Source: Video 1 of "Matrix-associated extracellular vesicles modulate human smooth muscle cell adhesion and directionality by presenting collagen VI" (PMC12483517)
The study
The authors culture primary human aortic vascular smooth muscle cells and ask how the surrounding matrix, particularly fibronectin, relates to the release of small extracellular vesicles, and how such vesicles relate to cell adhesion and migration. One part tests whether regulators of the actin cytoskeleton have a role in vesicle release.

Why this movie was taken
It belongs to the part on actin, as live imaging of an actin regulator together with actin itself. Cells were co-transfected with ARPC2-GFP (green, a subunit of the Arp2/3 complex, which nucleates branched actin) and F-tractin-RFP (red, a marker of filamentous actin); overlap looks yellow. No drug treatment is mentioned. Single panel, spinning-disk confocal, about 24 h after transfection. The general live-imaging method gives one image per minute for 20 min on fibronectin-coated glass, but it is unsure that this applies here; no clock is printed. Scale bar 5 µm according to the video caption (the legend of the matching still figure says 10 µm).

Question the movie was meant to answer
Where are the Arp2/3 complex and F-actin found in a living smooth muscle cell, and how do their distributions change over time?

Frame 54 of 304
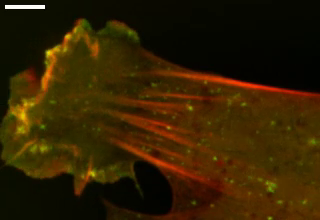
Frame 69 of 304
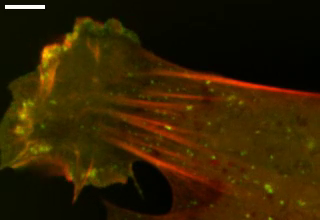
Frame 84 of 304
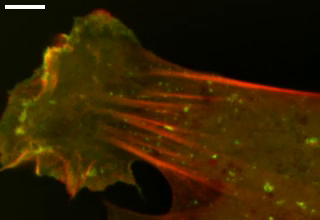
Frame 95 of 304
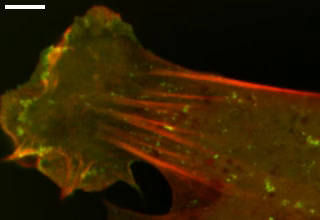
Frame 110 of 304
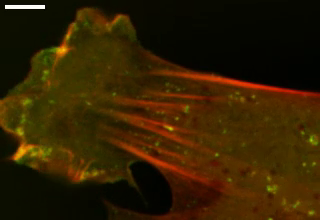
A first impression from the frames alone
ARPC2 remains at old edges after F-actin fades, without visible rearward flow. Seen: as new sheet forms ahead, the old margin loses F-tractin and breaks into ARPC2-rich patches that stay roughly in place; the upper-flank patches later regain F-tractin (155-181). Known: branched networks usually flow rearward and Arp2/3 is released as branches disassemble. Inference: ARPC2 may be held at adhesions or membrane, leaving a primed trace of an old edge. Accumulated folded membrane or unassembled overexpressed ARPC2 could look alike.

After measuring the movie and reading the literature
Near-fixed Arp2/3 patches outlast actin at cell front
In one moving smooth muscle cell, spots of an actin-branching protein stay at nearly fixed places longer than the actin around them, and some were already there before the cell edge drew back to them; what holds them is untested.

This is one cell in one movie. No adhesion or membrane marker, endogenous ARPC2 or FRAP is available, so the nature of the patches is untested.

A smooth muscle cell pushes out thin sheets, which ruffle, fold back and are replaced. The first reader saw ARPC2, part of the Arp2/3 complex, stay at old edges after F-actin had faded. Persistence is confirmed; the old-edge origin is mixed.

There are 82 distinct images with negligible drift and bleaching. ARPC2 in the front, with red subtracted, keeps its pattern longer than F-tractin: correlation 0.52 against 0.24 after 12 images, with stress fibres at 0.95 as positive control. Peaks chosen alike in each channel keep 0.60 and 0.20 of their contrast after 10 images. Of 40 long tracks, 33 move no more than about 5 px net, but only 75 of 598 tracks are long. The striking state, F-actin lost and ARPC2 kept, is 8-9% of site-times against 3-4% for the reverse; keeping both or losing both is commoner. At the outer node F-actin never clears.

Kymographs show fixed green stripes with red ridges moving rearward across them. The ridges carry some ARPC2, so rearward movement is visible in the region. Of 14 tracks present at the start, the edge later came within 6 px of 6, and 5 of these began at least 7 px inside; an earlier margin before filming remains possible. Of 26 tracks with a seen start, 8 began within 6 px of the edge, which keeps the reader's idea alive for a minority.

Patches concentrate where the edge retreats to. About half of the early patches (10 of 20) lie near the later border; the tests are weak (p=0.04 and 0.07; corner correlation about 0.3). F-actin is enriched at the same corners, so this is not specific to ARPC2.

My best account, about 50%, is adhesion sites that hold or renew Arp2/3. Small focal complexes occur in such sheets in this cell type. Podosome-like patches, retained Arp2/3 and overexpression clusters remain. 'Primed' is not supported.

The paper uses the movie for lamellipodia and moving spots only. Adhesions that set the flow boundary, with ruffling and withdrawal, and vinculin-Arp2/3 binding are known; low Arp2/3 in focal adhesions and filopodial spots not following vinculin speak against. What is left as new is the near-fixed, longer-lasting ARPC2 in this cell: a new case of a known kind.

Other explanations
1) Podosome-like or ventral/endocytic actin patches: ~20%. For: VSMCs make podosomes (abstract). Against: podosome cores should be F-actin rich; these are at times low in F-tractin. No marker tested.

2) Arp2/3 retained after the old margin's actin disassembles (the first reader's idea): ~15%. For: 8 of 26 tracks with a seen start begin within 6 px of the edge; tracks present at the first image may come from an earlier, unfilmed margin; Arp2/3 can stay on mother filaments in vitro (abstract). Against: 18 of 26 start deeper; material on moving actin should move with it.

3) Overexpression clusters or vesicles: ~8%. For: overexpressed; body puncta exist and are also fairly persistent (lag-18 correlation 0.31 against 0.44 in the front). Against: front patches follow the border.

4) Thick or folded membrane: ~5% for the ARPC2-only states. Against: green contrast 35-60 with red ~8-9. For: it fits the many states in which both channels are bright; no membrane marker.

5) Drift, bleed-through, display, repeated frames: <2%. Stress fibres give a local green/red slope of 0.10; a larger 0.25 was subtracted.

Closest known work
Nearest: PMC2535565 (opened, keyword passages): new focal adhesions in the lamellipodium, ruffling at them, withdrawal and regrowth of the lamellipodium, adhesions setting the flow boundary. Same edge behaviour, with paxillin. Left as new here: ARPC2 at near-fixed sites outlasting F-tractin, in one cell, without an adhesion marker.

PMC11568829 (opened, passages): vinculin binds Arp2/3; hybrid complexes purified from chicken smooth muscle; vinculin retains Arp2/3 at cell-cell junctions. Same retention idea, other site.

PMC5651867 (opened, passages): Arp2/3, vinculin and integrin gather at the leading edge before filopodia form.

PMC2639383 (opened, passages): Arp2/3 puncta in filopodia, also at previously retracted edges, but dynamic, with actin, and not reliably with vinculin or paxillin; weighs against an automatic adhesion reading.

PMC9953007 (opened, passages): Arp2/3 not highly enriched in focal adhesions, though vinculin may capture branched networks at nascent adhesions.

Abstract only: PMC3206032 (ventral actin waves, then adhesion) and PMC10816697 (Arp2/3 survives debranching).

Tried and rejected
Rejected: drift, repeated frames, bleaching, bleed-through; membrane folding for the green-only states. Narrowed: 'trace of an old margin' does not fit the 5 tracks that were inside before the edge came, but is not excluded for tracks starting near the edge or before filming. Two runs of the symmetric peak test gave no or cut-off output; rerun complete. Track links can jump at crowded nodes. A check sites were chosen by green, hence the symmetric tests. Not run: a test of whether retraction slows when it meets a patch.

